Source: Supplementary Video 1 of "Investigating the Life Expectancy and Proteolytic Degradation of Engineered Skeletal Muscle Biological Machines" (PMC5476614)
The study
The authors build millimetre-scale "bio-bots" from mouse C2C12 myoblasts in a fibrin and Matrigel matrix. The cells compact into a muscle strip around the two pillars of a 3D-printed hydrogel skeleton, whose pillars are joined by a flexible beam. They study how long the strips last and which proteases break down their matrix, with or without aminocaproic acid (ACA), a serine protease inhibitor.

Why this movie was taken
It checks the state of a strip from the 3x ACA group (3 mg/ml) after about 7 months of culture. The printed label "Spontaneous" marks the recording without applied stimulation; a companion movie uses electrical pulses. Single greyscale panel, with no fluorescent marker described. The strip and its translucent skeleton are both in view. The printed clock runs from 02:11 to 02:21, probably minutes:seconds (about 10 s, 61 frames). Scale bar 1 mm.

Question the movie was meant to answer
After this long in culture, does the muscle strip show any movement without stimulation, and if so, where, how large and how regular, and does the skeleton move with it?

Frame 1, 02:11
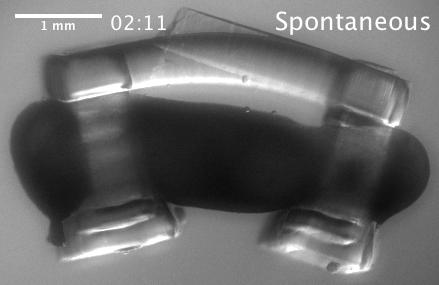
The system is an engineered skeletal muscle that has held together on its skeleton for about seven months. C2C12 myoblasts in fibrin and Matrigel compact the matrix by pulling on it, then fuse into multinucleated myotubes. In an active myotube, membrane depolarization releases calcium from the sarcoplasmic reticulum, and actin and myosin shorten the sarcomeres. The matrix passes that force to the pillars and bends the beam. Plasmin and other proteases can digest this matrix, and ACA limits plasmin-driven fibrin breakdown, which probably helped this strip last.

The tissue remains one continuous, light-blocking mass, roughly 1.2 mm thick between the pillars and looped around both, with no visible tear or thinned neck. The pillars' free ends lean toward each other and the beam is bowed, so the strip probably holds the skeleton under standing tension. This could come from the compacted matrix and resting cell tension, or partly from a lasting set in the hydrogel, and it does not prove active contraction. Opacity cannot show how many myotubes survive either; at this thickness, diffusion probably leaves the core poorly oxygenated.

With no nerve and no applied pulses, any twitch must start within the tissue. The recording asks whether myotubes still fire, whether they do so together, and whether their force moves the pillars.

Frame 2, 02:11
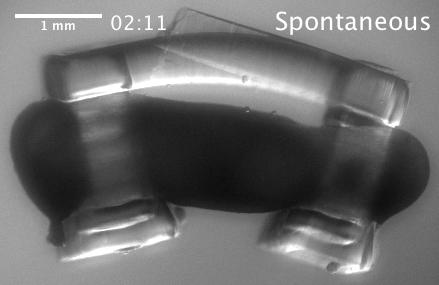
The strip is mechanically quiet over this interval, which lasts less than a second on the clock. Its upper and lower margins, the small particles stuck to its surface, the pillar feet and the bowed beam all keep their positions, so no contraction large enough to resolve has shortened the tissue or loaded the skeleton.

This fits muscle between twitches, when the sarcoplasmic reticulum has taken calcium back up and few crossbridges are cycling, but a strip that no longer fires would look the same. A few myotubes could also be twitching out of step, with their small forces absorbed by the surrounding matrix and inactive tissue. A skeletal myotube twitch typically lasts a few tenths of a second, so so short a quiet spell cannot separate these possibilities. The unchanged bend does show that the standing load on the beam is steady over this time.

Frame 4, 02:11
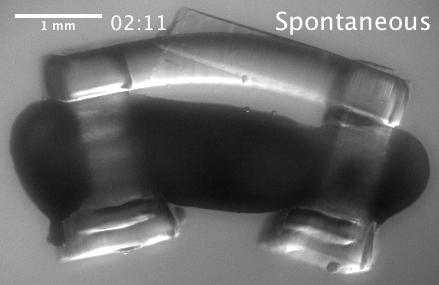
The strip stays at rest, with no twitch in the muscle between the pillars or in the end loops. Its margins and attached surface particles hold their places, the pillar feet keep their spacing to within about half a micrometre, and the beam keeps its bow. The faint changes in shading within the opaque tissue come without any shift of its edges, so they are not evidence of contraction.

The clock still reads 02:11, so the total quiet time remains under a second and could simply be a pause between spontaneous firings. Because the skeleton holds so still, a coordinated contraction strong enough to load it by even a micrometre or so is excluded here. Weak or unsynchronized myotube activity remains possible, particularly deep in the strip, if the old matrix and non-contracting tissue absorb the force before it reaches the pillars.

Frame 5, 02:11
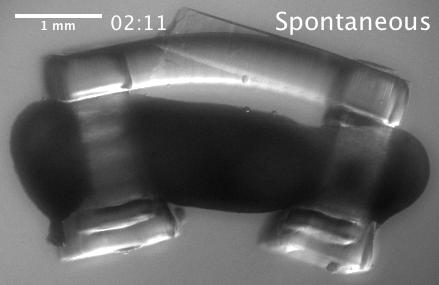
The muscle remains mechanically silent: no part of the strip shortens measurably, and the skeleton gains no visible load. The debris stuck to the strip's upper surface stays in register with the beam, and both tissue margins and the pillar feet hold their positions. Local shortening balanced by stretch elsewhere could leave the pillars still, but it should drag the surface debris along, so this also argues against a sizeable local twitch beneath that stretch of surface. Small or deep contractions remain possible.

The clock has still not advanced past 02:11, so this adds only a fraction of a second to the quiet period and cannot tell resting, excitable myotubes from ones that no longer fire. The unchanged beam curvature means the standing tension, whether held by compacted matrix, resting cells or set in the hydrogel, does not depend on any twitch seen so far.

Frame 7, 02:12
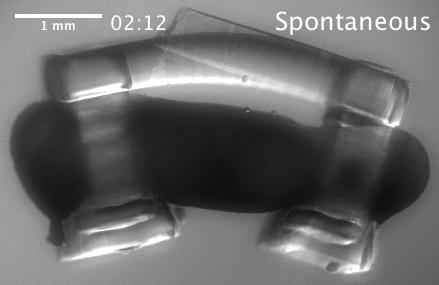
The muscle stays mechanically quiet as the clock passes into 02:12. The surface particles and the tissue's lower margin hold their places against the beam, and the pillar feet and beam curvature show no added load. The dark patch inside the strip varies slightly in shading, but the tissue edges do not follow, so this is not evidence of shortening.

About a second of recording now contains no resolvable twitch. Because this exceeds the few tenths of a second a single twitch usually takes, the strip is not beating together at several twitches per second with visible force. Slower or irregular firing is still possible: without a nerve, myotubes fire only when their own membrane drifts to threshold, and the intervals can last seconds. Weak, unsynchronized contractions absorbed by the matrix, or a loss of excitability, would look the same so far.

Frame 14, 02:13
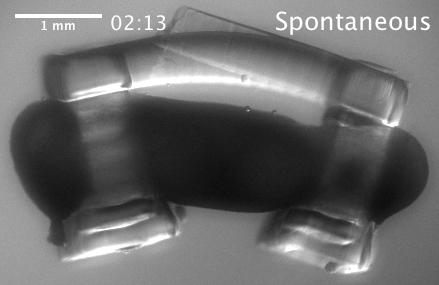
The strip now makes its first twitch, small but strong enough to load the skeleton. After a further quiet stretch, within the last sixth of a second or so, the foot of the pillar opposite the loop with the dark tissue tag moves inward by about 16 µm and the tagged side's foot by about 8 µm, so the feet close by about 24 µm, while the beam's crest rises by about 10 µm. Camera shake would move everything the same way, but the feet converge, and the debris on the tissue slides about 6 µm toward the far pillar while the speck on the beam moves about 10 µm the other way. This suggests the tissue between the debris and that pillar shortens most.

With no stimulus, some myotubes probably reached threshold by themselves, released calcium and pulled through still-continuous matrix. This weakens the earlier possibility that excitability was lost. Relaxation has not been seen, so a twitch is not yet separable from a slower rise in tension, and one event shows no rhythm.

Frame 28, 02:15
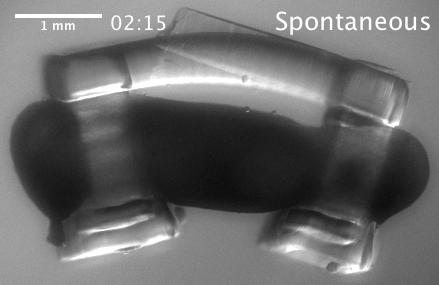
The strip relaxes from its first twitch and then begins to beat. The far pillar's foot springs back within about a third of a second and rests there, then three more twitches follow, in early 02:14, late 02:14 and 02:15. Each pulls that foot inward by about 16 µm, closes the feet by about 23 µm and lifts the beam's crest by about 10 µm. The first pause lasts about 0.8 to 0.9 s and the next two about 0.6 s. By the end of the interval the foot has returned to within about 3 µm of its resting place.

The return answers the last note's question: these are twitches, and not a lasting rise in tension. Myotubes probably pump calcium back into the sarcoplasmic reticulum and release their crossbridges, letting the bent hydrogel and the matrix re-stretch the muscle. After seven months the tissue therefore retains a reversible contraction, with no tear visible. The similar size of the four pulls suggests that much the same group of myotubes fires each time, though the movie does not show which cells or how they are kept in step.

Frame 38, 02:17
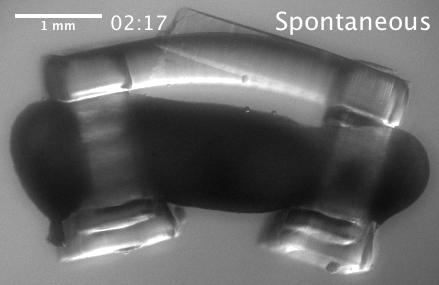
The strip keeps beating, with three more twitches in this interval, one at the end of 02:15 and two during 02:16, about 0.5 to 0.6 s apart. In each, the far pillar's foot moves inward by about 16 to 20 µm, the tagged side's foot comes to meet it and the beam's crest rises by roughly 10 µm. The interval ends between beats, with the far foot about 3 µm short of its first resting place.

Each twitch lasts only about a quarter of a second at half height, which fits myotubes releasing calcium briefly and pumping it back while the bent beam restores the tissue's length. The whole skeleton flexes with every beat, so the surviving matrix still carries force from muscle to both pillars.

The pulls at 02:16 close the feet by about 27 to 28 µm, a little more than the 23 to 24 µm of the first beats. More myotubes may now join each beat, or each may pull harder after recent activity, as twitch muscle can; these are guesses, and six frames per second can miss a peak. The pauses are shorter and more even than the first one, so a rhythm is emerging.

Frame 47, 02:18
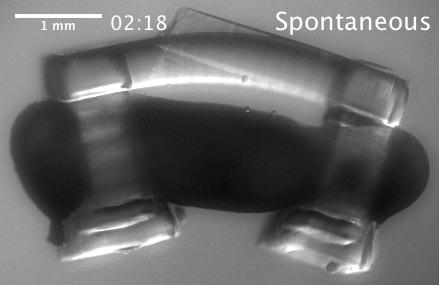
The strip contracts three more times here, in late 02:17, at the start of 02:18 and again about half a second later. Each twitch draws the far pillar's foot inward by about 15 to 19 µm and the tagged side's foot inward by 6 to 8 µm, with the beam's crest rising by about 10 µm. The two feet move toward each other, which neither drift nor camera shake would produce. The interval ends as the last of these beats is relaxing.

The beats are now about 0.5 s apart and more even than at the start, so the myotubes behave like a self-paced group firing together about twice a second. A handful of cells firing out of step would blur into small, irregular shifts, whereas here the pulls are discrete and of similar size. No voltage or calcium is recorded, so how the cells stay together is not shown. Electrical contact, one branched myotube network or stretch from neighbours could each do it. Between beats the skeleton springs back to nearly the same shape, so the shortening is almost fully reversible.

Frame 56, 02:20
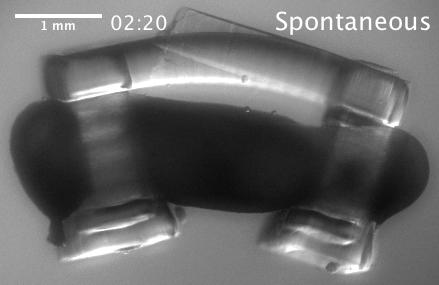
The strip beats steadily at about two twitches per second. Two contractions fall in 02:19 and one at the start of 02:20, each about 0.5 s after the last. Each draws the far pillar's foot inward by about 21 µm, closes the feet by about 29 µm and lifts the beam's crest by about 12 to 13 µm. The interval ends as the last twitch relaxes, with that foot about two thirds of the way back.

The three pulls are nearly identical in size and spacing, so probably much the same myotubes are recruited each time and have recovered enough to respond fully within half a second. Without a nerve, such a rhythm needs cells that drift back to threshold on their own and some means of drawing their neighbours along; neither is visible here.

Between beats the feet stay about 3 to 4 µm closer together than in the quiet opening. Some tension may persist because the next twitch arrives before relaxation is complete, or the matrix and hydrogel may recover slowly. No tear or progressive slip accompanies it.

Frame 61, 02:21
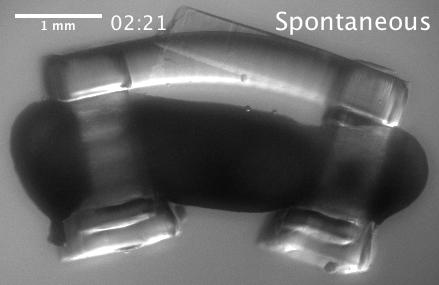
The strip twitches twice more in this last stretch, in 02:20 and at 02:21, half a second apart, and each time loads the skeleton. The far pillar's foot moves inward by about 21 µm and the tagged side's foot by about 9 µm. The far end loop is drawn in by about 17 µm and the beam's crest rises by about 13 µm. The surface debris slides toward the far pillar while the beam speck moves the other way, repeating the 02:13 pattern and arguing against drift. The first of the two relaxes by more than half within one sixth of a second and is nearly gone after a third of a second.

These beats keep the size and spacing of those before them, so the surviving myotubes are firing spontaneously in a regular rhythm of about two per second, and the matrix still passes their force to both pillars. The recording ends at the last twitch, before it relaxes. After seven months, the tissue still shortens as a coordinated muscle without applied pulses, although its force is not measured here and the source of the rhythm remains unseen.

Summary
Myotubes in this seven-month-old strip shorten when membrane depolarization releases calcium. The surviving matrix carries their force to the pillars, and the bowed beam then stretches the tissue back. From 02:11 to about 02:13 the strip is still, under standing tension, with its pillar feet steady to within about half a micrometre. At about 02:13 (frame 14) it twitches: both feet move inward, the far end loop is drawn in and the beam rises. The twitch then recurs to the end of the movie, 15 times in all. The first interval is about 0.8-0.9 s, the next ones about 0.5-0.6 s, and from about 02:18 they settle at 0.5 s. Each pulse lasts roughly a quarter of a second at half height and has mostly reversed two frames after its peak. The feet close by about 23-24 µm in the first beats and about 29 µm in the last ones. Between late beats they stay 3-4 µm closer than at the start, so relaxation is nearly but not quite complete. No tear or progressive slip is visible.

The beats probably reflect self-firing myotubes acting together, though neither voltage nor calcium was recorded.

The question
Yes, the strip moves without applied stimulation, and the skeleton moves with it. The movie answers this clearly for presence, place and size, and mostly for regularity. In each beat the far foot moves inward by about 16-21 µm and the tagged side's foot by about 7-9 µm. The far end loop is drawn in by about 13-18 µm and the beam's crest rises by about 9-13 µm, while the surface debris and beam speck move in opposite directions. Motion is greatest at the far pillar. After two quiet seconds the beats are irregular at first and then nearly regular at two per second. About six frames per second cannot resolve the twitch's shape. A faster rhythm hidden by the sampling is unlikely, because the first twitch is followed over several frames back to rest.

The late rate equals one of the two pulse rates, 1 and 2 Hz, used in the companion movie. That no pulses were given here rests on the printed label, although the sudden start and uneven early intervals look more like intrinsic firing than pacing. Force and the contracting region are not measured, and one strip cannot show that ACA preserved it.

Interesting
1. Beating starts abruptly and then speeds up to a steady rate. In other work, C2C12 myotubes grown without nerves on soft gels also contract spontaneously for weeks [PMC7411013]. C2C12 rings cultured with motor neurons twitched at 0.9-1.6 per second [PMC6444989]. Denervated muscle fibres fire because their sodium channels activate spontaneously, and only sodium-channel blockers stop them in vitro [PMC4273590]. These myotubes may have a similarly unstable membrane. The onset is clear; the mechanism is a guess. Longer, faster recordings with tetrodotoxin or a nicotinic blocker would test it.

2. The pulls are similar in size but grow by about a fifth over the first few seconds, then hold steady. The similarity suggests that much the same cells are recruited each time, through one branched myotube network, electrical coupling or shared mechanical triggering. The growth could be extra recruitment, a stronger pull per cell after recent activity, or incomplete relaxation adding to the next beat. I am fairly sure of the growth, since it also appears in the beam, and less sure of its cause. Calcium imaging, with and without gap-junction blockers, would help.

3. The far pillar's foot moves about twice as far as the one beside the tissue tag. Active myotubes may be concentrated near it, or the other end may be stiffer or held. The asymmetry is secure, its origin uncertain, because the skeleton may also shift or turn as a whole. Mapping surface strain, measuring each pillar's stiffness, then staining sections for myosin and viability would separate these.

